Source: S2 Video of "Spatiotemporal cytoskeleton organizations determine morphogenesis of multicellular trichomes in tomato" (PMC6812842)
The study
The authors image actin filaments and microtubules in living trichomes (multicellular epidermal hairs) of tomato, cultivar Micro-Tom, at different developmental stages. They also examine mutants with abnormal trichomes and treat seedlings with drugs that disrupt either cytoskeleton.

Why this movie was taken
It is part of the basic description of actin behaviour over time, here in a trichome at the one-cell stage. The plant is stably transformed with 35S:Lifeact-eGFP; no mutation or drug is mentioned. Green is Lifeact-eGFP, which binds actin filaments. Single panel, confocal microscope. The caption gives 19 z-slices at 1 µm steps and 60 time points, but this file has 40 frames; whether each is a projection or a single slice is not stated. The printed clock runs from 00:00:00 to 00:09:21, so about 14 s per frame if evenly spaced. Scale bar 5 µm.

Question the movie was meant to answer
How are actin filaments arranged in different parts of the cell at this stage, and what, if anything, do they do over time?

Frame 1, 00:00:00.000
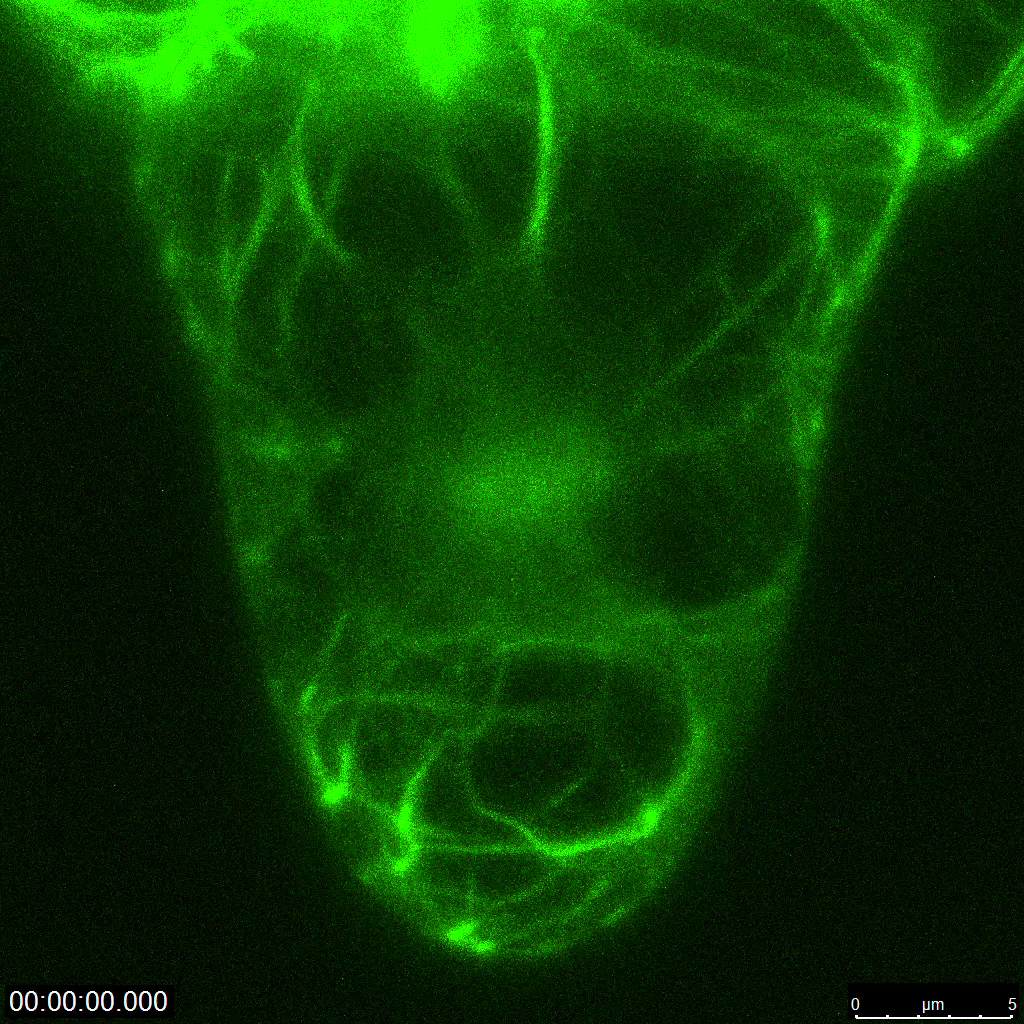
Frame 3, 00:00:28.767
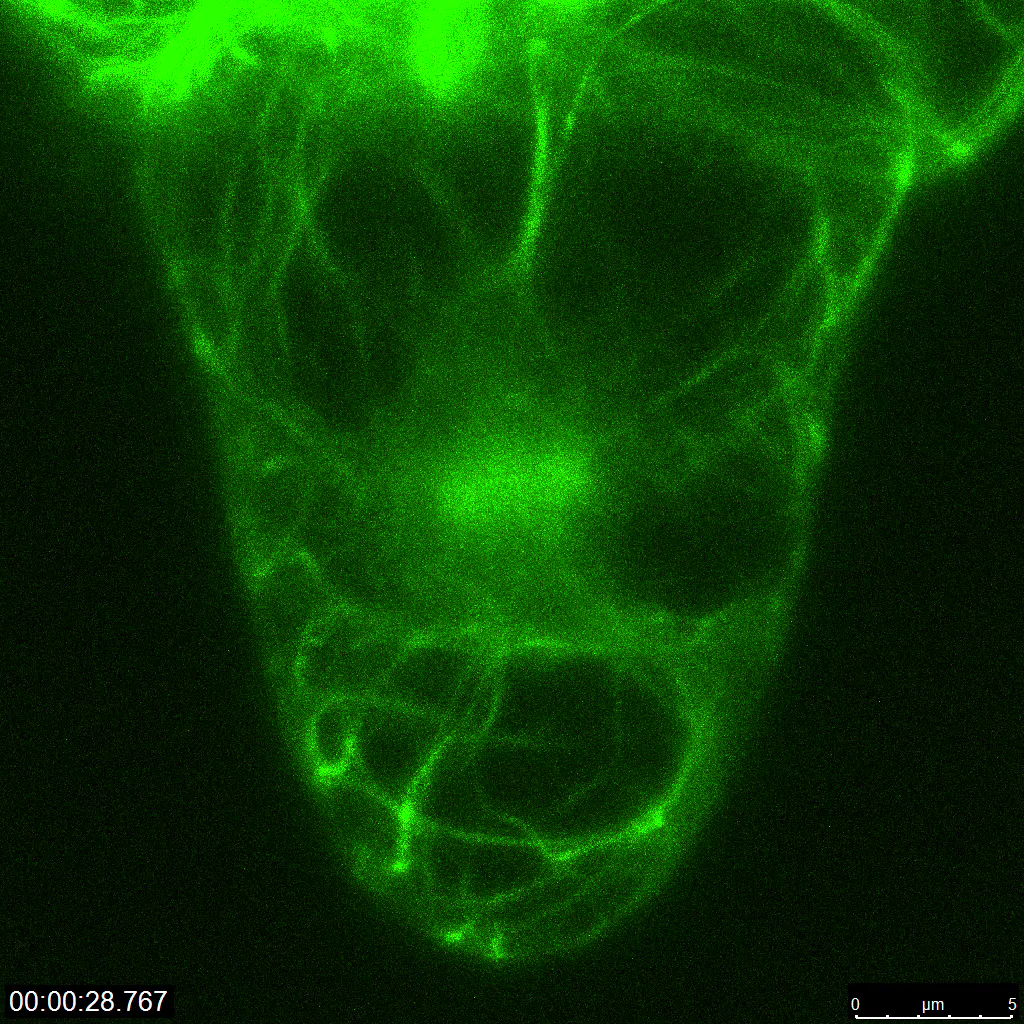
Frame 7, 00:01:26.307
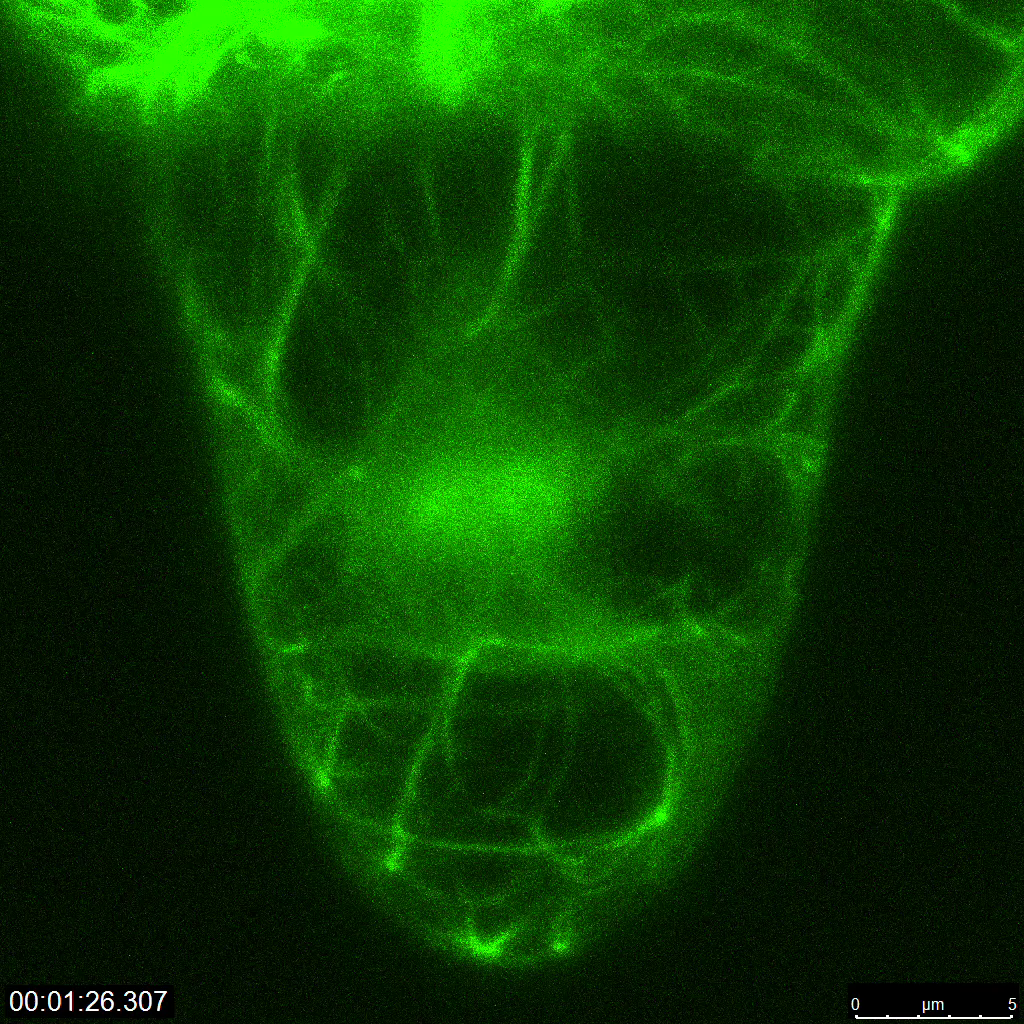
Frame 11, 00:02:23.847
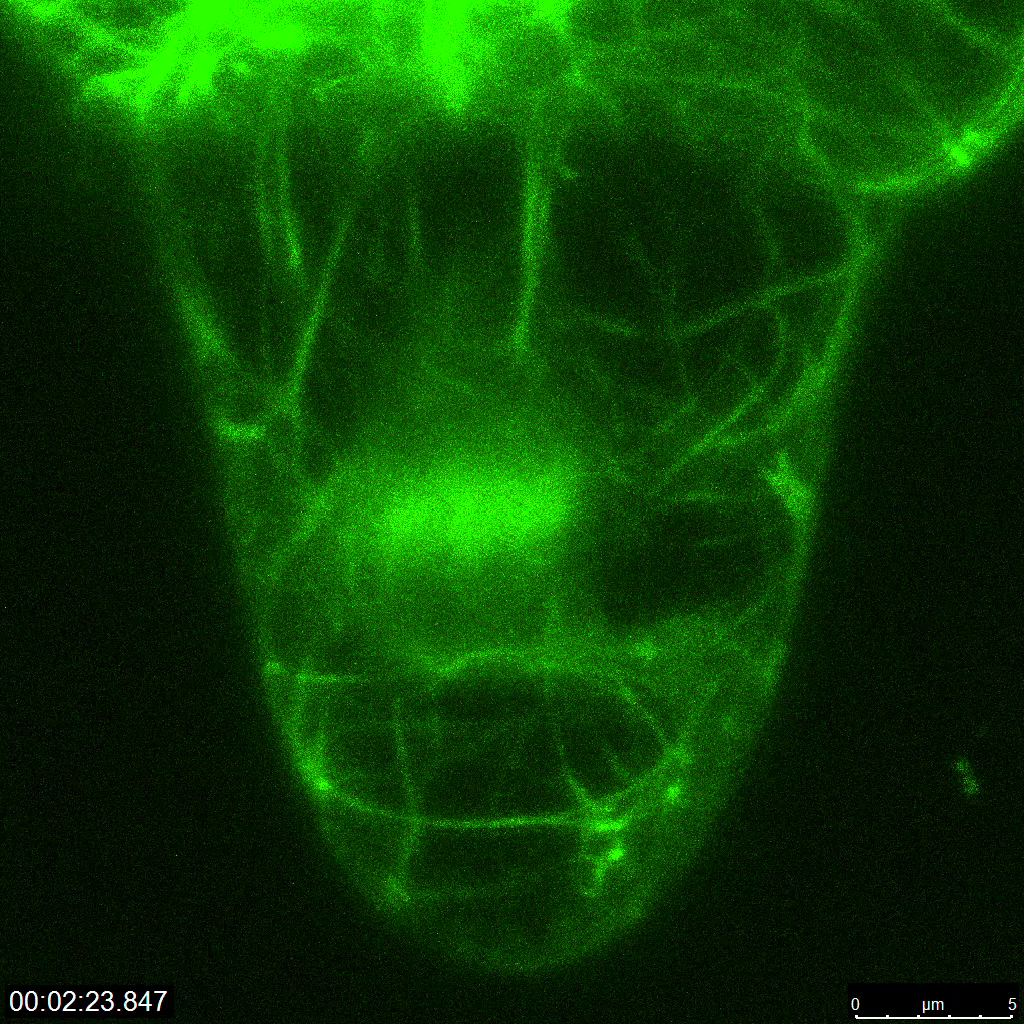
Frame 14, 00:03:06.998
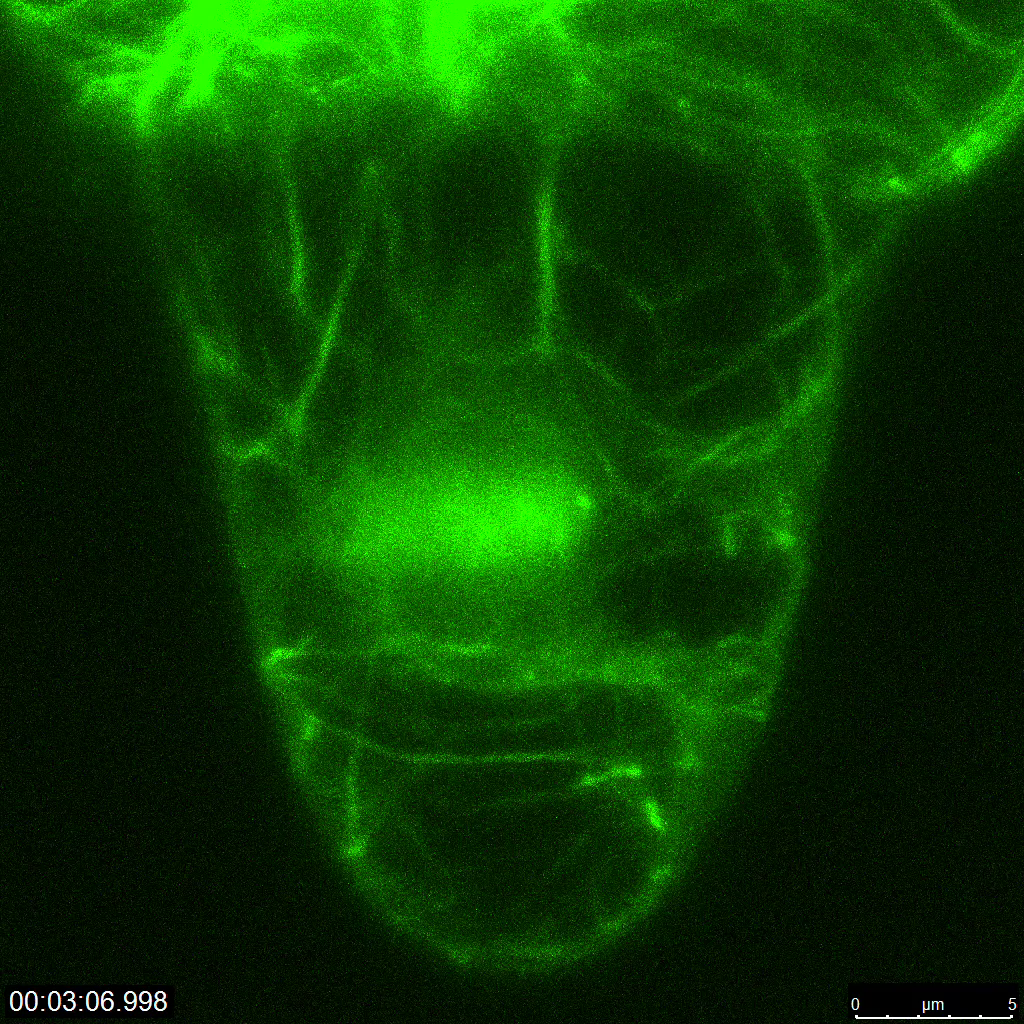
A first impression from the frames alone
Band growth is biased to one side from the start, away from the side holding a vacuole-like space. Seen across the whole movie: the band starts near the cell's midline. For the first three minutes its edge beside the dark space barely moves, while the other edge advances by roughly 3 µm. From about 4:00 to 5:16 both edges advance, but the lagging one then stops about 5 µm short. This revises the earlier note that growth became one-sided only after docking. Known: polarised plate growth occurs in vacuolated plant cells. Inference: a vacuole lobe may obstruct one edge, or more cytoplasm on the other side may favour it, so vacuole layout could determine which wall is reached first.

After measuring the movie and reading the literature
Wall-building band reaches one side first
In one dividing tomato hair cell, the actin-rich band that probably builds the new wall neared one side first, and the edge beside a dark, vacuole-like space at first drew back slightly, so part of the head start may be sideways sliding and not faster growth.

This rests on one dividing cell in one movie. The tests that would settle cause (full z-stacks, a vacuole-membrane marker, many dividing cells) cannot be run here, and none of the four other movies shows a division in the frames viewed.

The movie almost certainly captures something the authors do not name in the passages I found: cell division. A bright actin band across the trichome cell widens from 4.6 to about 10 µm in five and a half minutes and then fades, as a phragmoplast, the scaffold for the new wall, would.

The first reader said growth was one-sided from the start, away from a vacuole-like dark space. The asymmetry is real. Relative to the walls, the band begins centrally (gaps 7.1 and 6.7 µm); by frame 24 they are 2.8 µm on the left and 5.9 beside the dark space.

The description needs changing. In the first two minutes the right edge does not simply stay still but draws back, by 1.3 µm at half-maximum and 0.4-0.5 µm at two fixed thresholds, as the centre moves about 1.2 µm left. So some displacement, or loss on the right, accompanies left growth. How much is unsettled: at fixed thresholds the band also widens 1.4-1.6 µm, and the highest threshold, unreliable early, shows no retreat. The halo above the band moves left early, but returns to centre while the band stays left, and the lower halo does not follow early on. Later, the left edge leads in frames 14-20; the right gains after frame 20, when the left has stalled near its wall. The band tilts and levels again.

Does the dark space cause it? It lies beside the lagging edge. But right-edge advance does not follow its frame-by-frame changes (low power, no positive control), and when the space is smallest, in frames 27-31, the edge gains only 0.6 µm. Its area barely grows while the band shifts (18.1 to 19.3 µm²). A simple block or push is therefore not supported, though not excluded; richer cytoplasm or pulling on the left, and an out-of-plane shift, remain open.

Fig 3G, the figure for this movie, shows the bright body without analysing it. The nearest paper opened, PMC2490694, measures total plate diameter in tobacco cells, not separate edges. One-side-first division in vacuolated cells is, from memory, established (Cutler and Ehrhardt 2002), but I could not open it. I rate this a new case of a known kind.

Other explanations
1. Vacuole lobe physically blocks the right edge (first reader). For: it abuts the lagging edge; the right edge jumps 0.6 µm between frames 20 and 21 after the dark area was low (9.5-10.4 µm² in 19-20). Against: that area is back to 14.8 in frame 21; frame-to-frame right advance is unrelated to dark fraction or its change at lags -2 to +2 (all |rho| < 0.25, p > 0.2; about 31 noisy steps and no positive control, so weak); when the dark fraction is lowest (0.17-0.28, frames 27-31) the edge gains only 0.6 µm. The level correlation (rho 0.63) comes from trending series. About 20%.
2. One-sided growth from more cytoplasm, or cortical pulling, on the left. For: left median intensity 70 to 104 in frames 1-14, right 62-70; fixed thresholds show left growth exceeding right retreat. Against: band glow contaminates the left window. About 35%; compatible with displacement.
3. The vacuole pushes the band. For: its border follows the band. Against: its area grows only from 18.1 to 19.3 µm² in frames 1-9, so filling of space left by the band fits equally well. About 10%.
4. z-drift or an off-centre section of a disc. For: one view; slice or projection unknown. Against: width steady within 4%; no jump seen. About 15-20% as main cause, not tested.
5. Threshold artefact: explains part of the right retreat; not the left-right asymmetry, which half-maximum, 150 and 165 share. Under 10%.

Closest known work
Nearest opened: PMC2490694 (passages read), actin and cell-plate expansion in tobacco BY-2. Same: actin at an expanding plate, timed. Differs: total diameter (square root of time), not each edge; passages found do not treat one-sidedness. Left as new: per-edge, wall-referenced timing in one tomato trichome cell.
PMC4171706 (passages read): myosin VIII and actin guide phragmoplast expansion to the cortex in moss and tobacco; cites Venverloo and Libbenga on vacuolated cells. Differs: nothing on edge bias beside a vacuole in passages found.
Searched inside, nothing relevant found: PMC12058911 (31), PMC12804373 (28), PMC11234383 (32), PMC3395808 (33), PMC4410512 (30), PMC6747500 (38). PMC10118269 not in the open collection (37).
From memory only, not found in searches 19 and 23: Cutler and Ehrhardt 2002, polarised cytokinesis in vacuolate Arabidopsis cells; as recalled the plate reaches one side first, the same kind of event. A lead, not a test.

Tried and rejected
Dark area versus right gap (rho 0.63) rejected: both series trend. Step-wise lag tests found nothing, but had no positive control and so do not exclude coupling. Lower-halo centroid dominated by cortical filaments. Brightest-core centroid (-1.3 µm by frame 9, back to about 0 by 20-23) follows internal brightness and does not support a lasting displacement. Row-wise gradient edges scatter on the left. Right-edge tracking after frame 32 discarded: band fades, masks break. Fixed 125 merges with left cytoplasm, so only its right edge was used; fixed 180 unreliable early and late. A first draft called the early phase mostly sliding; fixed thresholds do not support 'mostly', so it was narrowed.

